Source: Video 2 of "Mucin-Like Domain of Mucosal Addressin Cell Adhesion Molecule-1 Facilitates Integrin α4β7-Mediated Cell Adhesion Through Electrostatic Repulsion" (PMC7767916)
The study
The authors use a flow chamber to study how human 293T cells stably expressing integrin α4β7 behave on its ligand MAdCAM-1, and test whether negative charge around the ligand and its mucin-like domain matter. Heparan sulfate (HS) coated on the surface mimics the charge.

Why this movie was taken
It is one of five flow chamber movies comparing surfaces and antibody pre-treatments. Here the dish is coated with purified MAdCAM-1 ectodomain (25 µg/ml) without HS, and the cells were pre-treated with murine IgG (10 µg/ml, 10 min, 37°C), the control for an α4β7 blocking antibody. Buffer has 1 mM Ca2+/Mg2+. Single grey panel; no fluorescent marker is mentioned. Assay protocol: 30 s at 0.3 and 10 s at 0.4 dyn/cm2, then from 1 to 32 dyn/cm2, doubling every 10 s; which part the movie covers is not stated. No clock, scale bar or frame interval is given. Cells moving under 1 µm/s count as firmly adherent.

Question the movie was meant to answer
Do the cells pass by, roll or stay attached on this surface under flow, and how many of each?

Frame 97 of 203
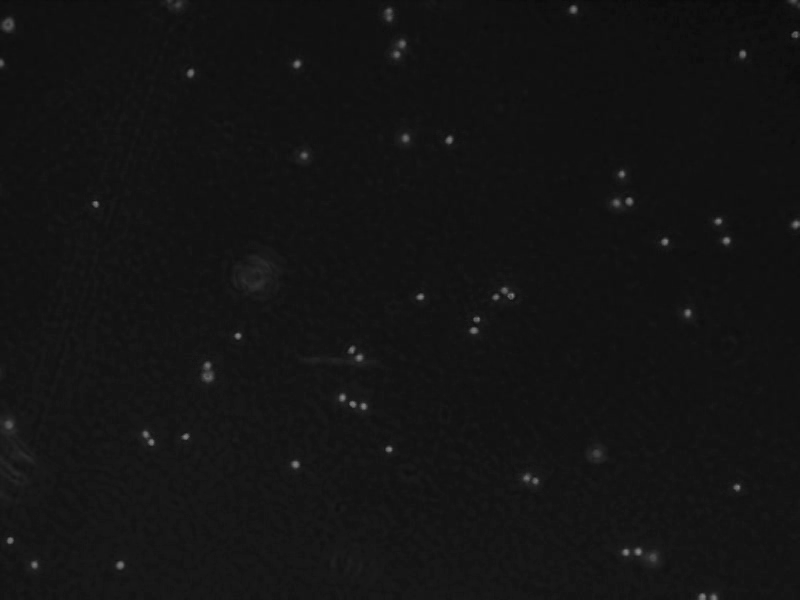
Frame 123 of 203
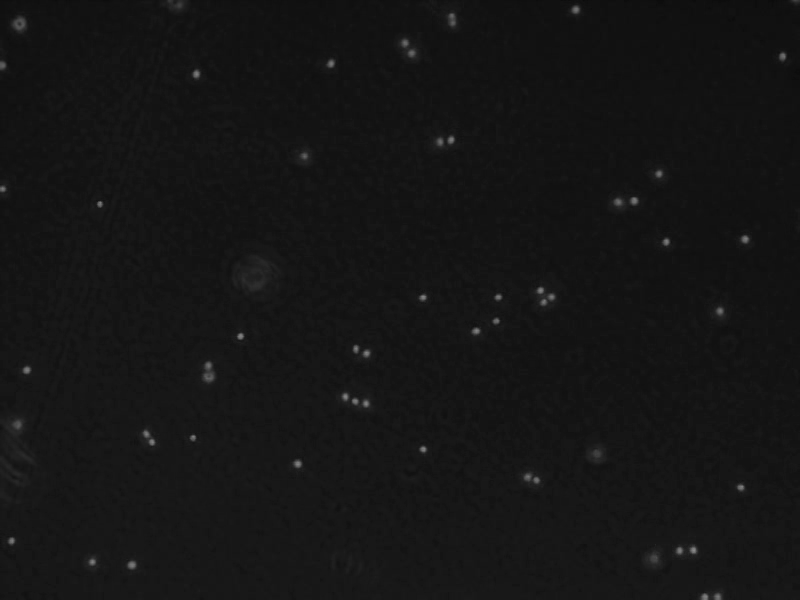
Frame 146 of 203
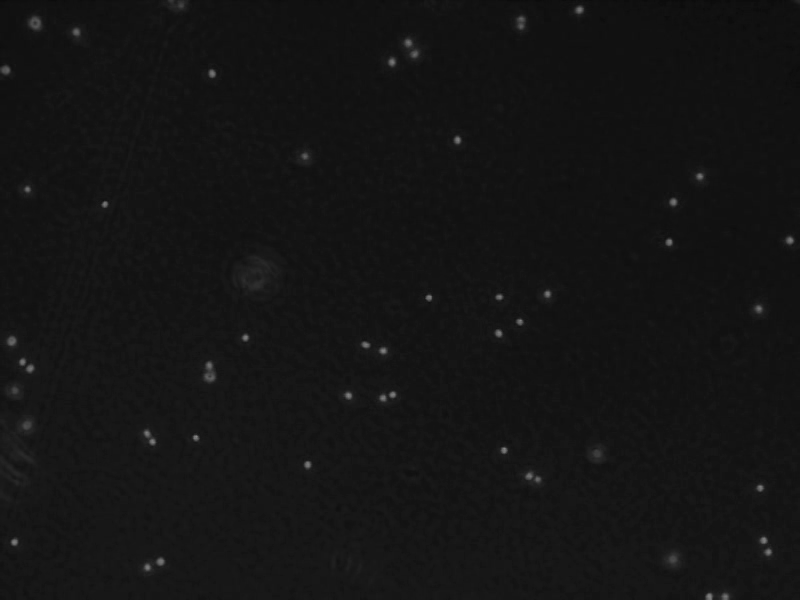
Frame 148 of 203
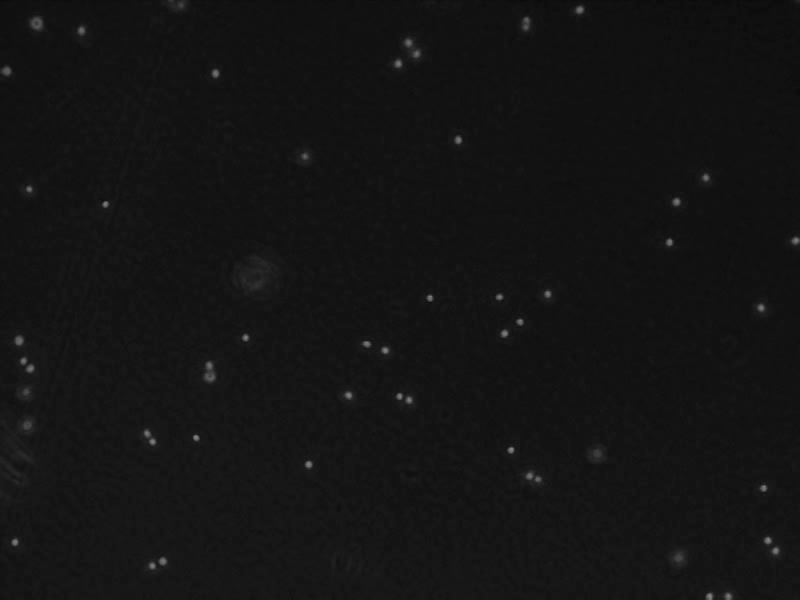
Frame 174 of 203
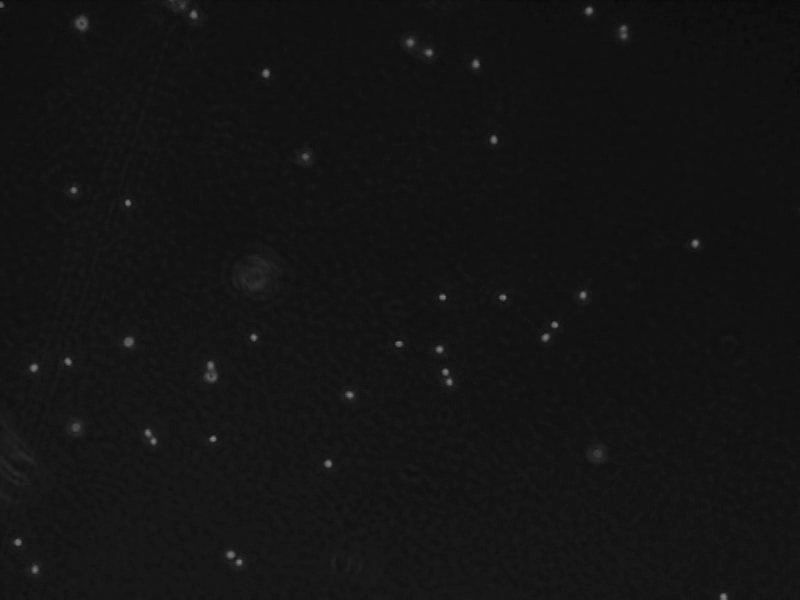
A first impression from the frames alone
Some cells keep nearly constant rolling speed while presumed shear rises fourfold; others speed up with each doubling. Seen, approximate positions from the sheets: the doublet advances about a third of a diameter per frame through the presumed 2, 4 and 8 dyn/cm2 steps, with little trend. The lower-middle single roughly doubles its speed up to the presumed 4 step, then stays near 0.4 diameter per frame at 8 and shows no increase over frames 162-168, before it is lost. A downstream single instead about doubles its speed at each of the 4, 8 and 16 steps. Established: selectin rollers show speed plateaus because more bonds form as load rises. Inference: alpha4beta7-MAdCAM-1 may have a similar automatic braking in some cells only. This is more specific than easing within a step, because it concerns the steady speed between steps.

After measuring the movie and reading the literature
Already-rolling cells speed up less than flow
One pair of joined cells kept almost the same rolling speed while the flow force rose eightfold, and most other cells that were already rolling also sped up less than the flow, but the movies do not show two separate kinds of cell.

Cells held by integrin α4β7 on MAdCAM-1 are dragged by flow that doubles every 10 s. The first reader saw some cells hold their speed while others doubled it, and proposed braking in a subset. What causes any braking is untested here: there is no integrin label, ligand map or pump log.

Timing is recoverable. Attached cells lurch together every 20 frames from frame 83, at the same frames in the HS movie. With the published protocol these are the starts of 1, 2, 4, 8, 16 and 32 dyn/cm2, by inference.

The doublet is real: 2.17, 2.47, 2.88 and 2.71 px/frame from 1 to 8 dyn/cm2, exponent 0.12±0.09, rising to about 3.8 at 16. It is the only near-flat cell of 9 measurable rollers; Movie 3 has 0 of 22. The second 'braked' cell, the lower-middle single, has the steepest exponent of the nine, 0.89; its plateau is one step and a few frames before it vanished. No downstream single doubled at every step.

Cells already rolling mostly gained less than shear did: exponent below 1 in 9 of 9 (5 clearly), and 20 of 22 in Movie 3 (16 clearly). This does not extend to all attached cells. Nearly stationary ones often more than doubled, for example 20 of 34 from 4 to 8, and choosing rollers by speed favours shallow slopes.

Are there two kinds of cell? A lasting trait should make successive speed ratios agree within a cell. In Movie 3 they do not (r=-0.22, 24 cells; clustered interval -0.57 to 0.16), against 0.61 to 0.81 for constant and doubling classes. In Movie 2, nine cells are too few: -0.57, interval -0.85 to 0.36. Milder classes are not excluded, and spread exceeds within-step noise. Stop-go motion is seen directly: tracks 3 and 5 fall to about 0.1 px/frame and recover.

The source plots near-flat mean speed from 1 to 4 dyn/cm2 (Figure 1D) without discussing it in the passages read. Stop-go, force-resisting α4β7 rolling is published at lower shear (PMC10670920), and shear-stabilised rolling is modelled (PMC7013535). New are only per-cell speeds to 16 dyn/cm2.

Verdict: one near-constant doublet confirmed; the pairing with the single not confirmed; two classes not supported, though mild ones remain possible; mechanism open. The test needed is up-and-down shear on many labelled cells.

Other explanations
1. Two lasting cell classes, one braked. For: the doublet; Q and BIC. Against: the second named example is the steepest cell; the strong version conflicts with Movie 3 at thresholds 0.3-0.83. Strong version about 0.07, milder version about 0.2; the latter cannot be excluded.
2. The doublet is flat because two joined cells share bonds, drag or geometry. For: it is the flattest of nine and the only sustained fast doublet. Against: other close pairs in both movies do not stay flat, though several only touch transiently. Untested; about 0.35 for this one event.
3. Local ligand density along the path. For: speeds change within steps. Against: nothing measured. Untested; about 0.4, not exclusive.
4. Chance: 1 flat cell of 9 with wide slow fluctuations. Track 5 also fell from 4 to 8 dyn/cm2 (1.17 to 0.56) and then rose to 2.44. About 0.3, not exclusive.
5. Shear did not rise. Against: synchronous jumps in two movies and cell loss at later steps. Below 0.03; absolute stress is inferred.
6. Tracking or video artefact. Against: no repeated frames; cells followed by eye. Below 0.03.
7. Selection by the speed threshold and by loss of fast cells. It does lower the slopes and is a partial contributor.

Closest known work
Nearest: PMC7767916 (source, opened). Same cells and assay; mean speed nearly flat from 1 to 4 dyn/cm2 without HS. Differs: means only, none above 4.
PMC10670920 (opened): same receptor pair in RPMI 8226 cells; mean speed falls then rises, turning at about 0.3 dyn/cm2, with stop-go rolling and catch-slip bonds. Differs: 0.1-0.6 dyn/cm2, another cell type; no match for heterogeneity or individual cell in its text.
PMC7013535 (opened): model of shear-stabilised rolling with bistable firm and rolling states; theory compared with neutrophil selectin data.
PMC4928115, PMC8230032: search abstracts only, tethers in neutrophil rolling.
Recalled, not retrieved: Chen and Springer 1999 (automatic braking); de Chateau 2001 (α4β7-MAdCAM-1 rolling). Leads only.
Left as new: per-cell speed against shear up to 16 dyn/cm2 for 9 and 22 rollers, and one doublet near-flat over an eightfold rise.

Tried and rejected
Steps of 26 frames: rejected for 20 once synchronous jumps were found. One common top speed: ratio near 1 from 4 to 8 in fast rollers (0.99, n=5) but 1.88 from 8 to 16 (n=5); exponent did not track mean speed (r -0.26, -0.12). Mixture of two groups: trivial BIC gain. Flat doublets as a class: too few sustained pairs. My first reading of the ratio test as decisive in both movies was withdrawn: a check treated triplets as independent, and clustering by cell leaves Movie 2 undecided. Integrin level and cell size: not testable. Absolute µm/s: no scale bar.

